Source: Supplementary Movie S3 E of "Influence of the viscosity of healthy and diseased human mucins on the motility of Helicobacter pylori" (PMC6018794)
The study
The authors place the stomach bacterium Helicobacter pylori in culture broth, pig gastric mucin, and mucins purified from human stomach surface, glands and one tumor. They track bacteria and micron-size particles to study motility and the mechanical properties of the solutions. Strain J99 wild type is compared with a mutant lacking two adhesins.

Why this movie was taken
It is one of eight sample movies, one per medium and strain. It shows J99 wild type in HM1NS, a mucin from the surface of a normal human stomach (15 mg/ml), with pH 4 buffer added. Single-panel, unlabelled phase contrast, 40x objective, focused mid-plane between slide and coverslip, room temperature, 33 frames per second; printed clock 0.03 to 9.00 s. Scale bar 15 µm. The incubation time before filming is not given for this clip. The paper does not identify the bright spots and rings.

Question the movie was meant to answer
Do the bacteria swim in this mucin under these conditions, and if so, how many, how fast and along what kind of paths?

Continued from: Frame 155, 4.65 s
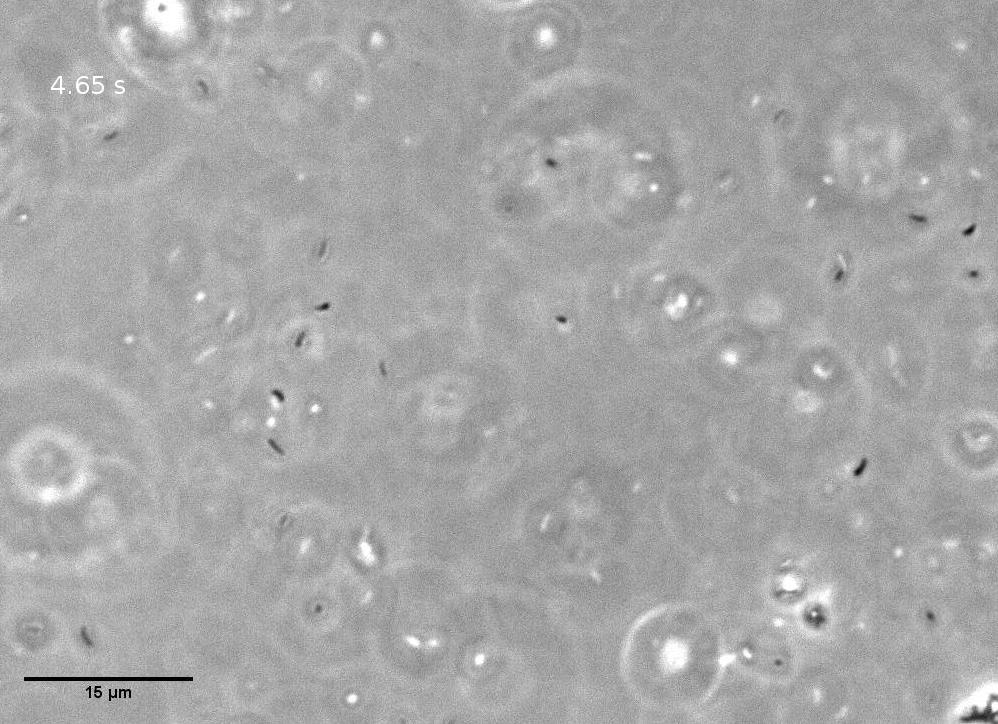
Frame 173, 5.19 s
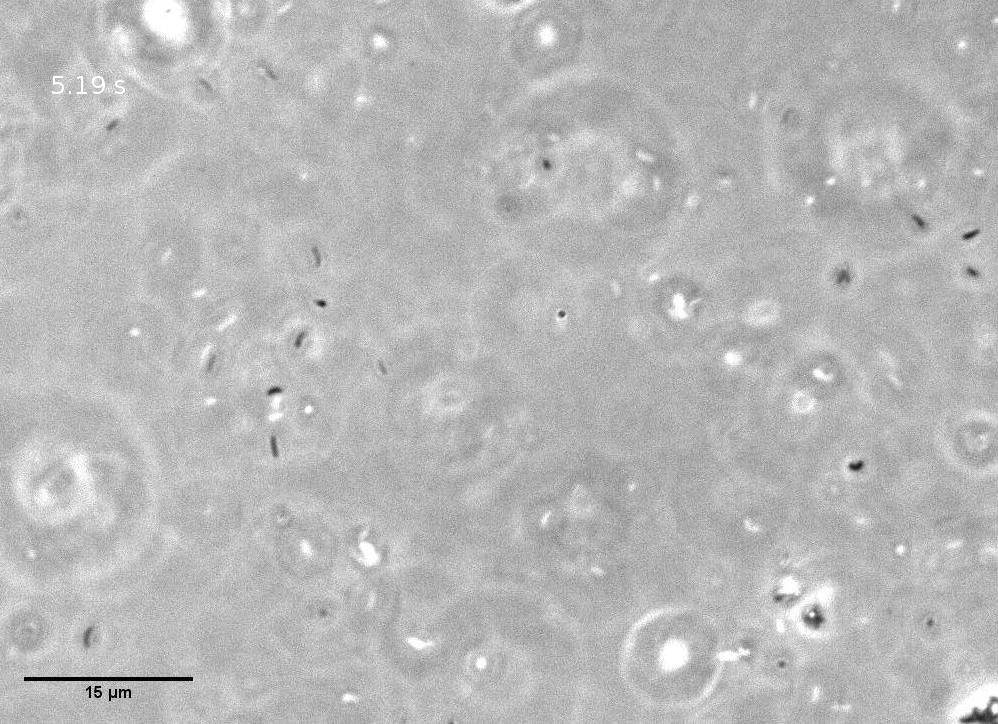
Two bacteria swim through this interval while the rest reorient in place. The cell left of the bent rod, now a bright curved rod, travels about 3.2 µm toward the dark clump in 0.54 s, roughly 6 µm/s, keeping its heading. Left of the column, a dark rod emerges below one bright rod-like body and runs past the next, covering about 3 µm in the last 0.5 s at a similar speed. The bright bodies stay behind, so they are separate cells or particles. Typical shifts over this time are about 0.3 µm and nearby bodies do not follow, so both motors are probably working in this mucin.

The weak swimmer at the lower right slows: it shifts only about 0.5 µm while fading to a small spot. It may have stopped or turned along the viewing axis; its earlier steady travel still favours weak swimming.

Elsewhere rotation dominates. The column's lowest rod swings to nearly parallel with the column, the mid-field cell tips almost end-on, and the curved rod near the scale bar turns and reverses its apparent curve, probably by rolling. The bent rod at the right foreshortens. Such pivoting fits thermal motion or a flexible tether, not a stiff gel.

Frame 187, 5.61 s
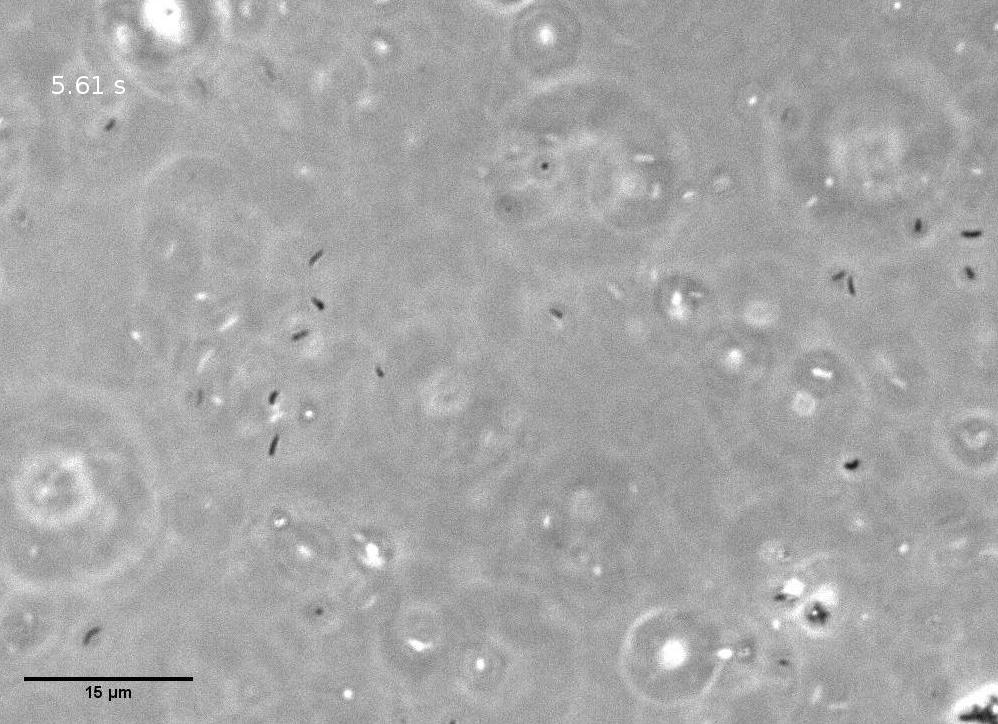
The two swimmers keep running, which makes active propulsion hard to doubt. The dark rod left of the column travels about 3.1 µm in 0.42 s, a little over 7 µm/s, in the same general direction and mostly along its own axis, past the bright rod-like bodies and toward the level of the column's lower end. The bright curved cell left of the bent rod covers about 2.6 µm, roughly 6 µm/s, on its heading toward the dark clump, and blurs at the end, probably by moving further from focus. Typical shifts are about 0.3 µm and the two headings differ, which argues against flow.

These motors therefore probably work in the mucin after the pH 4 buffer was added, but most other cells still only pivot. Near the column, two rods swing mainly in the first half, while the mid-field cell tips back into the plane late, shifting about 0.5 µm. A blurred dark body at the upper right resolves into two rods, probably neighbouring cells reaching focus rather than division.

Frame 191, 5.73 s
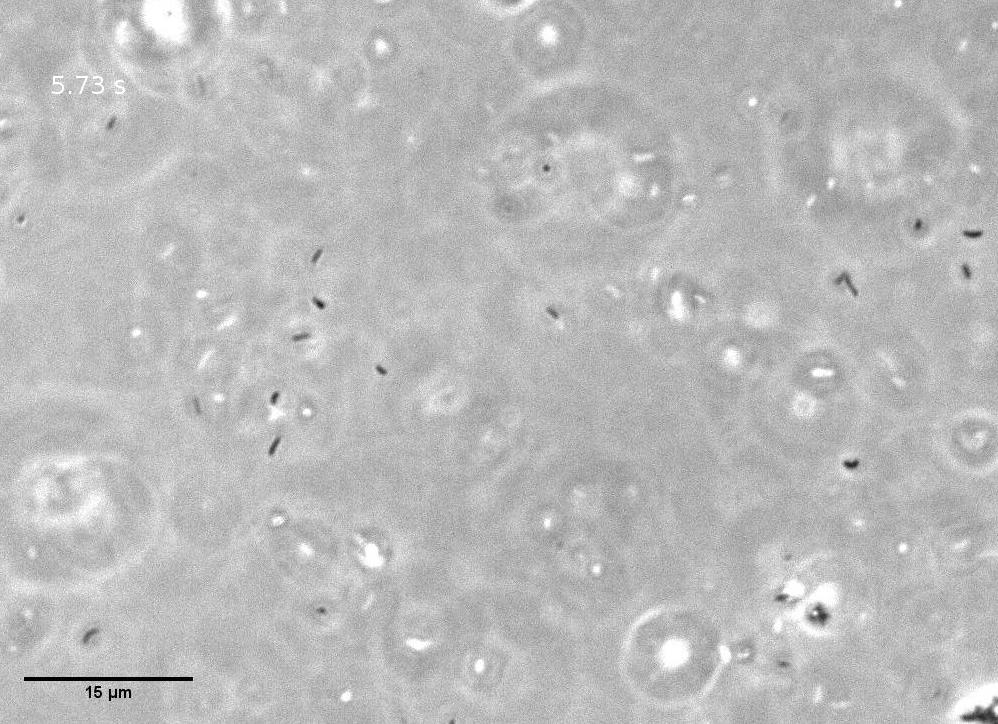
The swimmer left of the column keeps going. Over 0.12 s this faint rod advances about 0.8 µm, roughly 7 µm/s, in much the same direction as before, while the column's rods and nearby bright bodies barely shift. Most bodies shift by about 0.2 µm in this time, so the step adds to the case for propulsion. The cell also stays visible as its long axis turns, so its earlier fading did not mean it was leaving focus for good. The other swimmer, left of the bent rod, has spread into a broad faint blur and can no longer be followed reliably.

Most other bacteria only jitter and turn. At the upper right, the neighbouring pair gradually pivots until two ends appear to meet in a V; this may be only overlap in projection, so I would not call it adhesion. At the left edge, a faint body gradually darkens to a spot, probably a cell drifting or tipping into focus.

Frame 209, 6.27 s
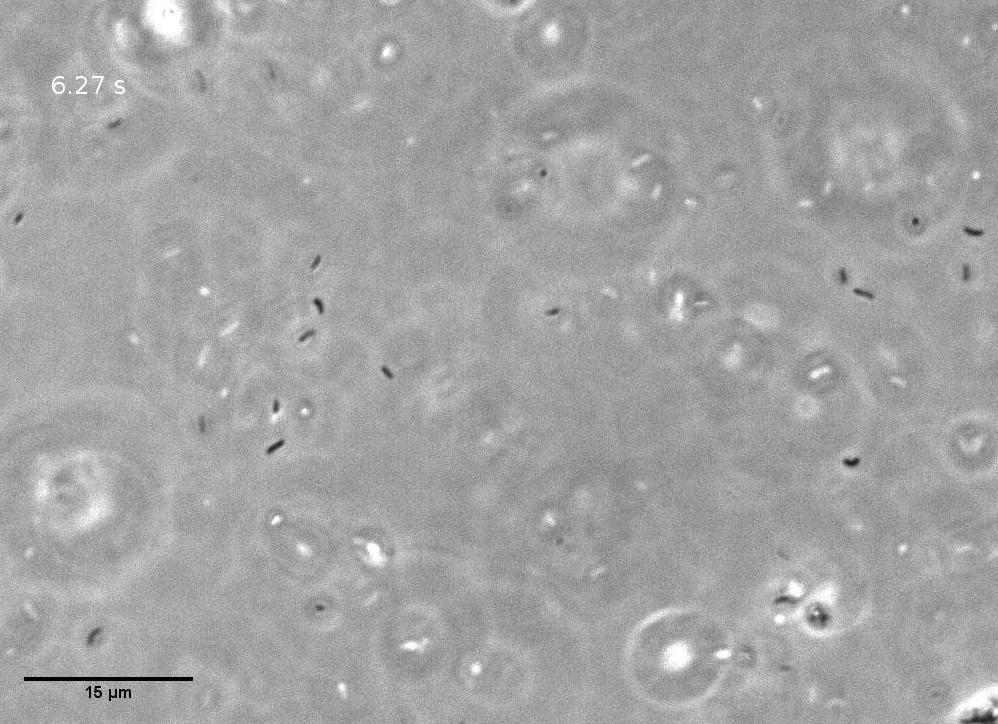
The swimmer left of the column carries on for roughly 2 µm, then stops. This rod moves in much the same direction at nearly 6 µm/s over the first 0.36 s, and then stays put or slips back by up to half a micron. Its long axis rocks to either side as it advances, which could be body wobble driven by flagellar rotation or just thermal turning. An advance continuing across four intervals is hard to explain by chance, so its motor was probably working; the stop could be a pause, a stall or a catch on mucin.

Other bacteria still mainly pivot. The column's lowest rod gradually swings flatter about a fixed centre. At the upper right, the V separates early into two rods that end clearly apart, so projection overlap is more likely than adhesion. The left-edge spot lengthens into a short rod almost in place, favouring tilting into the focal plane.

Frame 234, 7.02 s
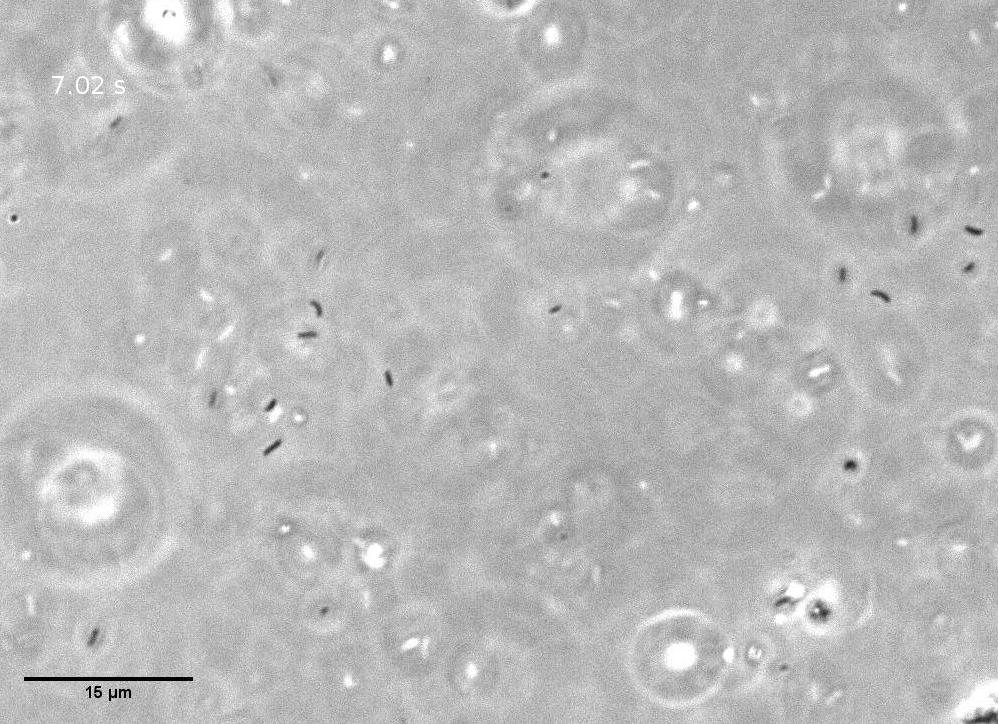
The swimmer left of the column does not stay stopped: what I take to be the same faint rod now backs up, probably reversing under power. It travels about 2.5 µm in 0.75 s, roughly 3 µm/s, heading back toward the bright bodies it had left. The movement is fairly steady, slowing only at the end, while those bodies and the dark rods nearby shift by much less, so flow is unlikely. Most bodies shift by only about 0.4 µm in this time, so a chance excursion is unlikely too. In other work, *H. pylori* reverses by switching flagellar rotation (PMC7834020), so the earlier stop may have been part of a reversal; a lasting catch on mucin now looks less likely.

Most other cells only reorient. The bent rod at the right and the left-edge rod tip to spots, while an upper-right spot lengthens into a rod. Below it, the rod that left the V drifts about 1.5 µm further from its neighbour and gradually reveals its curve, probably by rolling. This is more than most cells move, and could be slow swimming.

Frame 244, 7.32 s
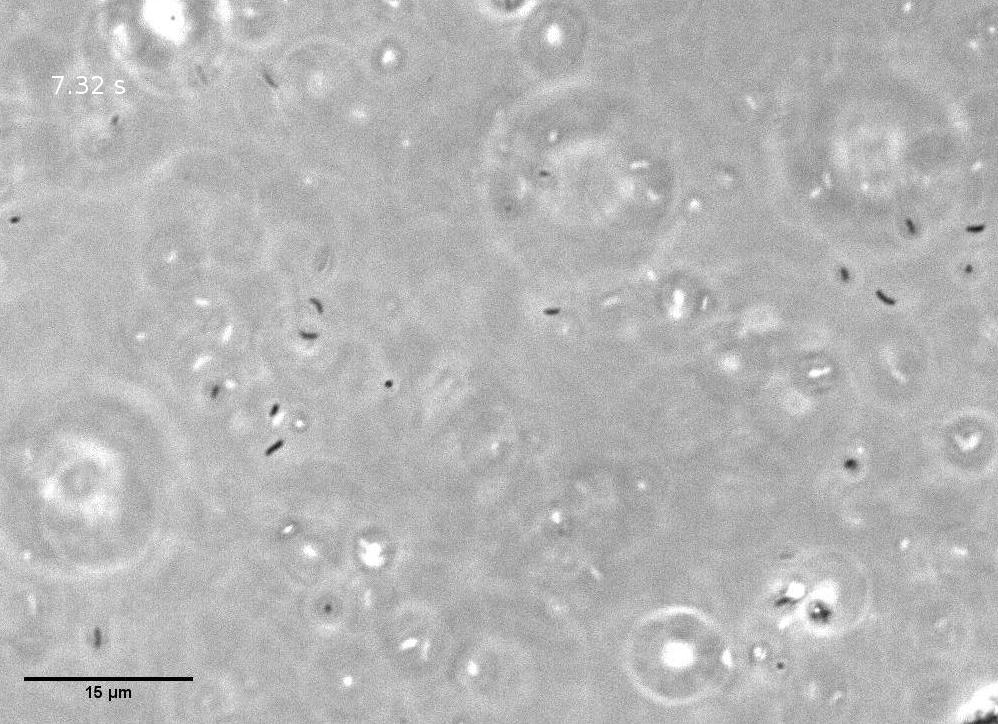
The swimmer left of the column shows no fast run. The faint rod keeps its place for about the first 0.1 s, then creeps about 0.6 µm further back toward the bright bodies. That averages roughly 2 µm/s, slower than its earlier advance, and exceeds the typical shift of about 0.25 µm without lying outside the range seen among cells that do not travel. The direction fits a continuing powered reversal but this step does not confirm it. Its motor could be pausing, or weakly driven.

Elsewhere the bacteria reorient about nearly fixed centres. The dark rod to the right of the column gradually tips almost end-on, while the mid-field cell swings flatter and lengthens. A rod in the pair above the column gradually reveals its curve, probably by rolling. One of the elongated bright bodies beside the swimmer also pivots, as the dark cells do, which supports its being a defocused bacterium.

One faint rod above that pair fades as another near the top left darkens, so these cells probably change depth independently rather than through a focus shift.

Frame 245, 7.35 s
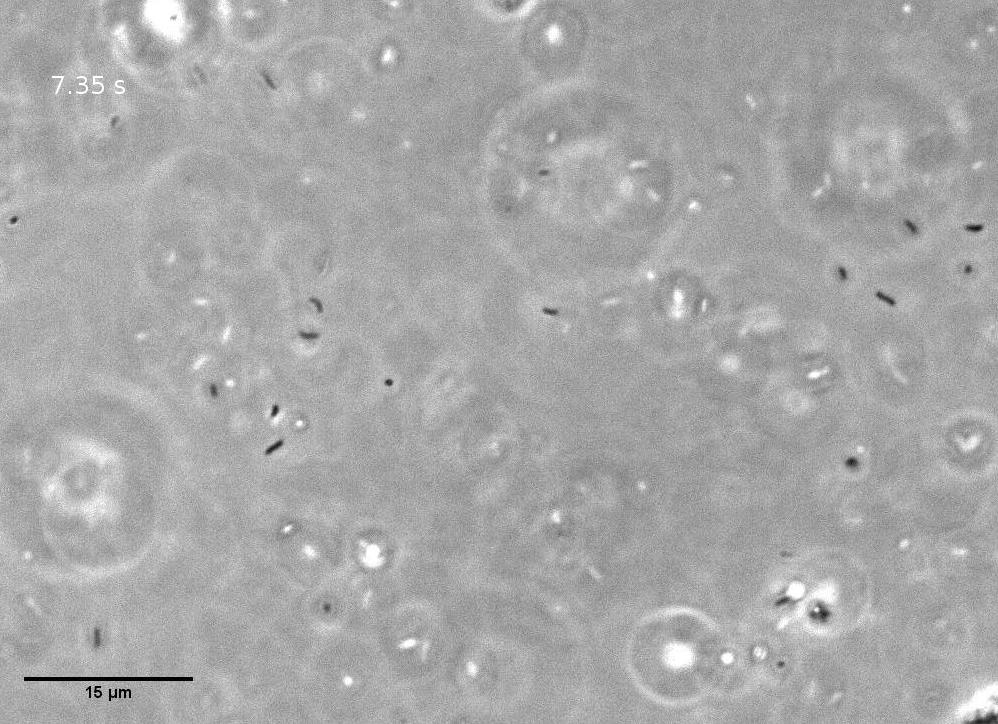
The bacteria do nothing clearly new in this single 0.03 s step: they jitter and turn by small amounts. The rods near focus shift by about 0.2 µm or less, as thermal motion should give, and a 10 µm/s swimmer would advance only about 0.3 µm, so the step cannot test for swimming.

The probable swimmer left of the column stays in place, but its short visible axis swings from leaning one way to leaning the other, by roughly 30 degrees. Flagella-driven body wobble could do this. However, the cell looks foreshortened, so a small thermal tilt would also produce a large apparent turn, and other cells turn too without travelling. At the right, a curved rod straightens in profile, probably by rolling about its long axis.

The earlier reading stands: most cells reorient freely, and this step neither supports nor weakens powered motion in the one probable swimmer.

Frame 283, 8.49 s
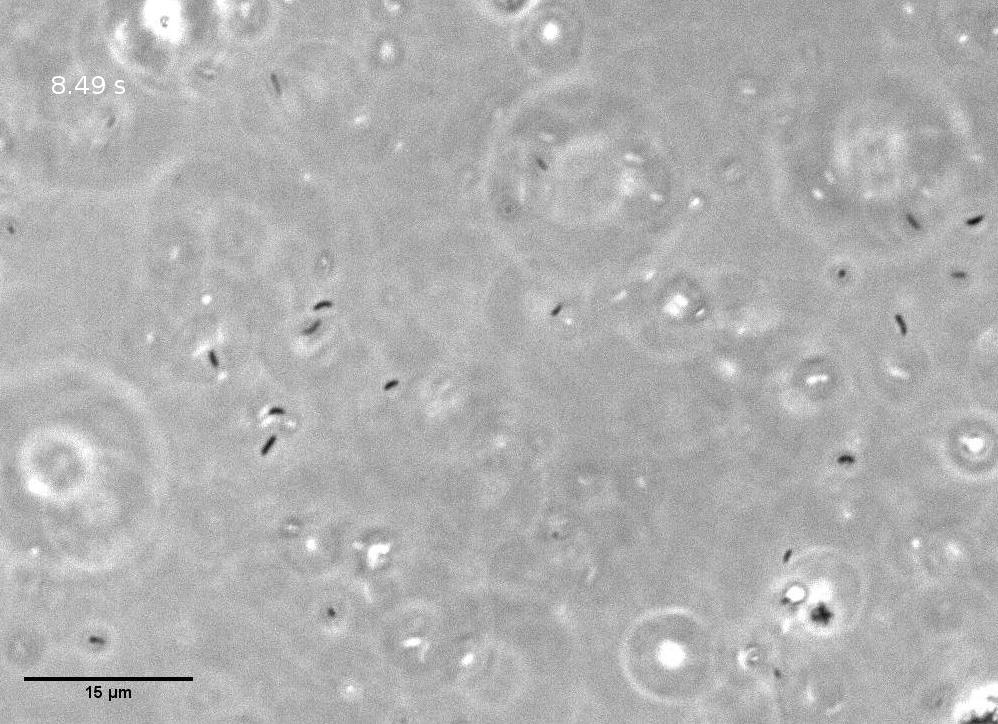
The swimmer left of the column keeps retreating, now slowly but steadily. This rod moves about 2.8 µm in 1.14 s, roughly 2.4 µm/s, without a clear pause, and sharpens as its visible axis swings from side to side. Most bodies shift by about half a micron in this time and the column barely moves, so a weakly driven reversal is much more likely than chance or flow. The slow step at 7.32 s was probably not its end.

A second slow swimmer is now likely at the right. The rod that left the V turns steeper early, then continues away from the other dark cells there, about 2.6 µm in all and mostly along its own axis, while its neighbours shift less and in different directions. It had already been moving away from its neighbour since the V opened, though on a flatter heading, so it changes course as it goes.

Other cells mainly reorient: the mid-field spot lengthens into a rod almost in place, and the rod near the scale bar swings nearly a quarter turn, mostly late, showing no rigid confinement.

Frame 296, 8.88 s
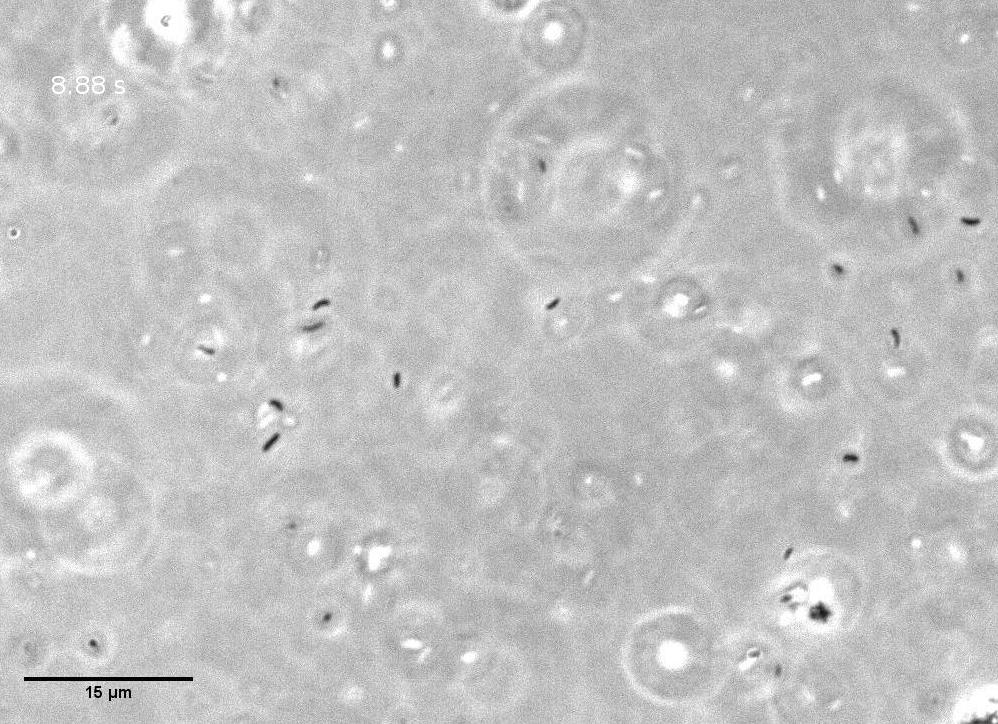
Two cells keep moving in ways that fit weak swimming, while most bacteria still only pivot. At the right, the slow swimmer continues away from the other dark cells, about 1.2 µm in 0.39 s (roughly 3 µm/s). It advances gradually and mostly along its axis, while neighbours shift by about half a micron or less. The typical shift is about 0.3 µm, and the same heading held over two intervals makes a chance excursion unlikely.

The swimmer left of the column retreats just under another 1 µm, mostly after the first 0.1 s, close to its earlier pace. Its visible axis swings to and fro before ending nearly flat and fainter, probably through wobble, thermal turning or a depth change.

The dark rod right of the column swings upright, mostly in the second half, and a short rod at the right turns steeply, both nearly in place. The left-edge cell becomes a bright-rimmed spot, probably changing depth. Local rotation remains easy, but sustained travel is limited to a small minority.

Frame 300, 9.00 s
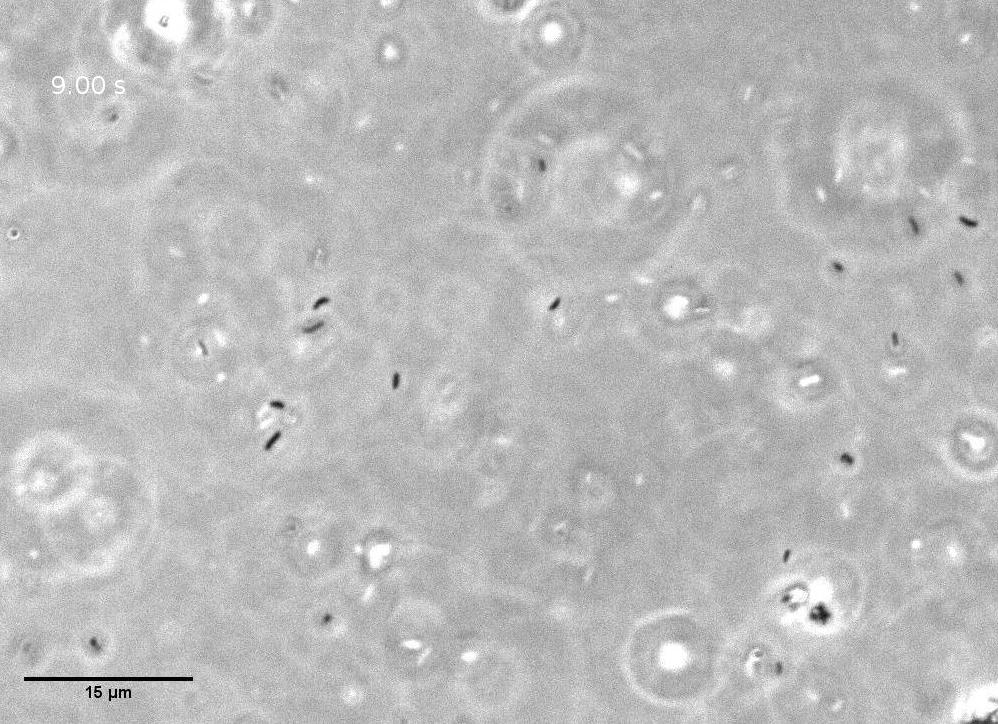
The bacteria end the clip mostly jittering and turning, with no new run. In these 0.12 s the swimmer left of the column shifts only a few tenths of a micron, while its visible axis swings from nearly flat to steep, mostly late. Wobble or thermal turning of a tilted cell could do this. The slow swimmer at the right shifts about 0.2 µm and foreshortens, which adds nothing on propulsion. The short rod below it also contracts to a compact, two-lobed spot, probably tipping rather than dividing.

Over the whole 9 s, at least three cells give good evidence of propulsion at about 6 to 8 µm/s: the faint upper-left cell early on, the cell that crossed focus left of the bent rod, and the rod left of the column, which advanced, stopped and slowly backed up. Three others, at the lower right, at the right and beside the slender cell, probably moved at about 2 to 4 µm/s. Most other cells near focus reorient freely, so stiff-gel trapping is unlikely for them. Weak or inactive motors, or flexible adhesin tethers, could explain their lack of travel; this clip cannot separate these.

